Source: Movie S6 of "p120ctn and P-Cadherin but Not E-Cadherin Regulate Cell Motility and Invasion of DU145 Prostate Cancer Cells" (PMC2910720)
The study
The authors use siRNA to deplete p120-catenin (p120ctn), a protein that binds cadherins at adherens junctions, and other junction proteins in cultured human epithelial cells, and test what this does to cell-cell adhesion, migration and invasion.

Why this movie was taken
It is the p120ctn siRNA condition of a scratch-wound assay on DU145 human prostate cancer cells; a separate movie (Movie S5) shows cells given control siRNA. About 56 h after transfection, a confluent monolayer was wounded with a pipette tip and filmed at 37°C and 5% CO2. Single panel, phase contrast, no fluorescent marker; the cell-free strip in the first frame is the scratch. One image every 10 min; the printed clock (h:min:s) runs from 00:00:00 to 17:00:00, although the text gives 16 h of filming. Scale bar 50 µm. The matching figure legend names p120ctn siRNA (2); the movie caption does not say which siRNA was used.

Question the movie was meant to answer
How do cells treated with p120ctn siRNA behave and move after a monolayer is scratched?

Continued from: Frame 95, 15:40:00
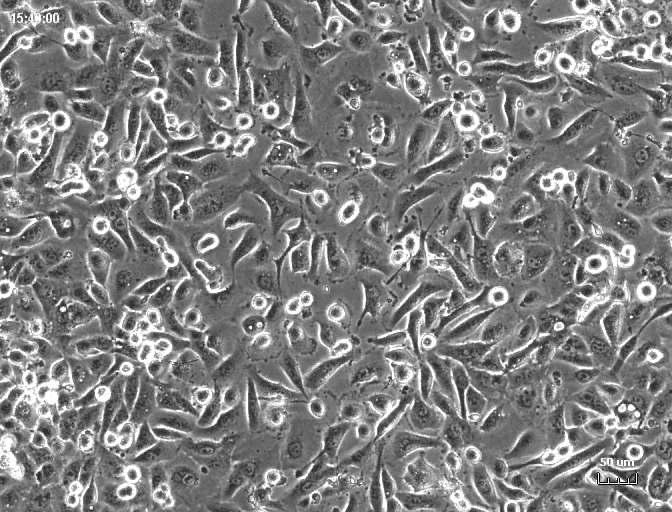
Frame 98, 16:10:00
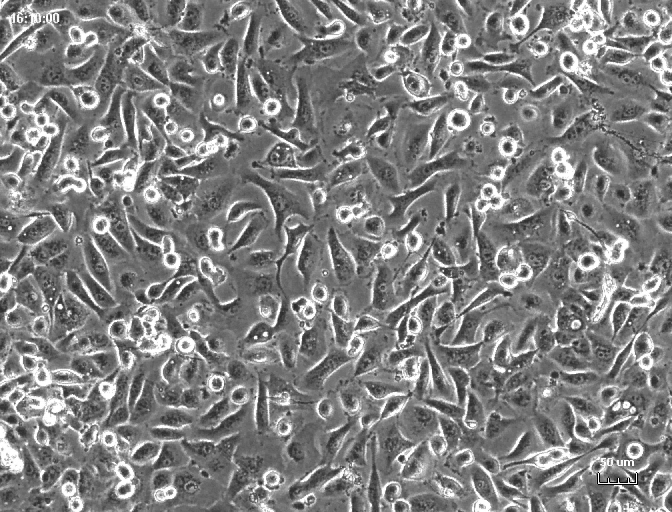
The wound stays patchily open, with spaces up to about 50 µm, while mitosis and respreading add to the cells filling it. The oval refractile cell in the gap blebs strongly at 15:50 and is a pair by 16:00, probably through cytokinesis, when contractile cortex often blebs; this supports mitotic rounding over recoil. On the right front another sphere seems to become a pair by 16:00, but the large upper-right sphere remains undivided, so delayed mitosis or loose attachment are both possible.

Three elongated cells side by side in the gap do not stay packed. The middle one narrows by 15:50 and apparently slips out as a round cell by 16:00, leaving roughly 30 µm of bare substrate, again consistent with weak lateral contacts, though the control must decide. Below, a rounded cell flattens and elongates. A star-shaped cell keeps its thin process, which by 16:10 touches or nearly touches an extension of the cell below; residual adhesion or a retraction tail could explain its persistence.

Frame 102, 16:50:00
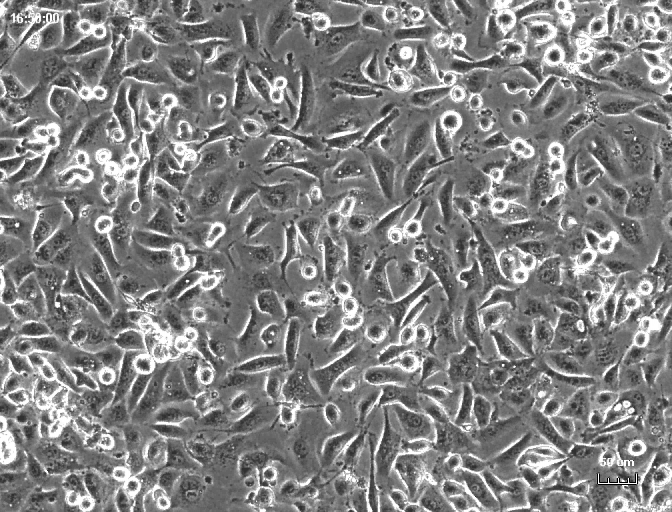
Cells still exchange positions in the nearly filled wound without sealing it, leaving openings of up to about 60 µm. The star-shaped cell's thin process loses any contact with the cell below by about 16:20, as that cell pulls in its extension and rounds; the process then shortens. This link was therefore brief. Above it, a large stretched cell pulls its lower end away by 16:30, narrows into a spindle by 16:40 and respreads broadly by 16:50, probably through actomyosin contraction followed by renewed actin protrusion.

At the left front, a crescent-shaped cell separates from an elongated follower by 16:40 and moves roughly 20 µm farther into the gap while the follower recoils. After nearly 17 h, closure thus comes from semi-independent cells whose contacts break and re-form, consistent with labile junctions after p120ctn loss.

The large upper-right sphere remains undivided two hours after rounding. That alone does not exclude mitosis: one right-edge cell here stayed round about 1 h 50 min before dividing, and a gap cell about 2.5 h. A delayed mitosis and loose attachment are both still possible.

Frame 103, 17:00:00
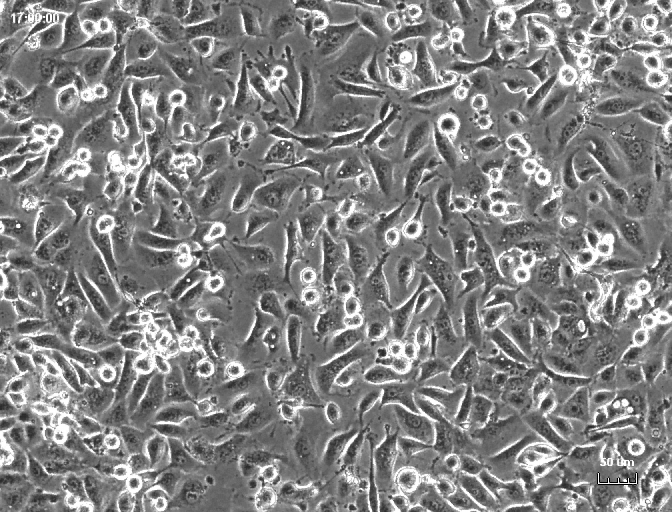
At the last time point the wound is largely filled but not sealed: openings of up to about 60 µm remain, and cells in it still change shape individually. A refractile, irregular cell in the gap becomes a compact sphere beside another round cell, and in the lower right front a large sphere appears within this 10 min, probably a cell entering mitosis, though contraction or detachment could look alike. The crescent at the left front keeps its lamella toward open substrate.

Behind the right front, two round cells together shift about 30 µm without spreading. That is several times faster than the fronts ever crawled, so they probably drift passively, which supports loose attachment. The large upper-right sphere stays undivided.

Overall, these cells are motile and substantially fill the scratch, but as a loose population whose contacts repeatedly break and re-form. In the control movie at the same clock the cells instead form a flat, polygonal, nearly continuous mosaic with only narrow openings along the meeting line, and far fewer refractile cells. This fits cadherin destabilised by p120ctn loss, though neither movie shows the proteins, and one field per condition cannot exclude chance or off-target effects.

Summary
In an epithelial sheet, cadherin–catenin junctions couple neighbours while actin-rich lamellipodia and myosin contraction move edge cells forward. Here the scratch left a gap of about 450–600 µm between largely intact margins (00:00). Edge cells spread lamellae and crawled in, first near 38 µm/h per front, then about 22 µm/h until 04:00 and 15–20 µm/h afterwards, leaving roughly 85–250 µm by 07:20. The fronts moved as loose sheets, but one cell was free by about 01:10 and a leader by 02:10; both later rejoined the sheet. Other cells detached, formed transient chains or regrouped, and bare substrate opened behind several leaders. Opposing cells met or nearly met from about 11:40 without zipping together; the first near-contact was undone by 12:10. From about 13:50 many cells crawled along the gap, reversed polarity, rounded up or respread, so openings up to about 60 µm long persisted at 17:00. Closure came mainly from crawling, with occasional divisions adding cells. Labile junctions after p120ctn loss, leaving less cadherin at the surface (known from other cells, PMC11532153), would explain this, but neither protein is visible.

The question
The treated cells are motile and largely fill the scratch, but as a loose population with repeatedly breaking and re-forming contacts. The control movie (S5) shows the contrast. Control edge cells occasionally stand alone too, but the sheets stay flat and nearly continuous, and at 17:00 they form a polygonal mosaic with narrow openings along the meeting line, whereas treated cells are elongated or refractile with substrate between many of them. The difference is therefore mainly in cohesion. Speed differs less: per front, treated cells averaged about 30 µm/h against 22 in the first 4 h, then both about 16–17 µm/h. Opposing treated cells met earlier (about 11:40, against roughly 15:00–15:40 in the control) partly because their scratch began narrower (mean about 525 against 610 µm). Detachment was often reversible and gave no evident lasting speed advantage. One field per condition cannot assign the difference to p120ctn with certainty, and the movie does not test invasion.

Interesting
1. Detached leaders turned along the wound or back toward the sheet (about 03:20–05:10), and one front cell reversed front and rear (about 14:00–14:30). Lost contact may weaken front–rear polarity. Moderately sure of the behaviour, unsure of the cause, since normal leaders can wander. Track cells in both conditions, with Rac reporters and centrosome position, and rescue with siRNA-resistant p120ctn.

2. Many cells rounded and then respread, and long tails persisted before release; one leader over 100 µm long recoiled to about 55 µm within 10 min. Altered Rho–myosin balance, which p120ctn can influence, or slow adhesion turnover could explain this. Sure of the shape changes, unsure of the mechanism. Image RhoA activity, myosin and paxillin, and inhibit ROCK mildly.

3. Refractile round cells were about 1.7 times as dense as in the control at the start and about 3.5 times at the end (roughly 200 against 57 per mm² of cell-covered area). Loose attachment seems likely for many, but slow mitosis is real for some: one cell stayed round about 1 h 50 min and another about 2.5 h before splitting, and a third sphere was undivided after two hours. Death or transfection stress could contribute. Count them in mock-transfected cultures and with a second siRNA, adding a histone reporter, a death dye and gentle washing.

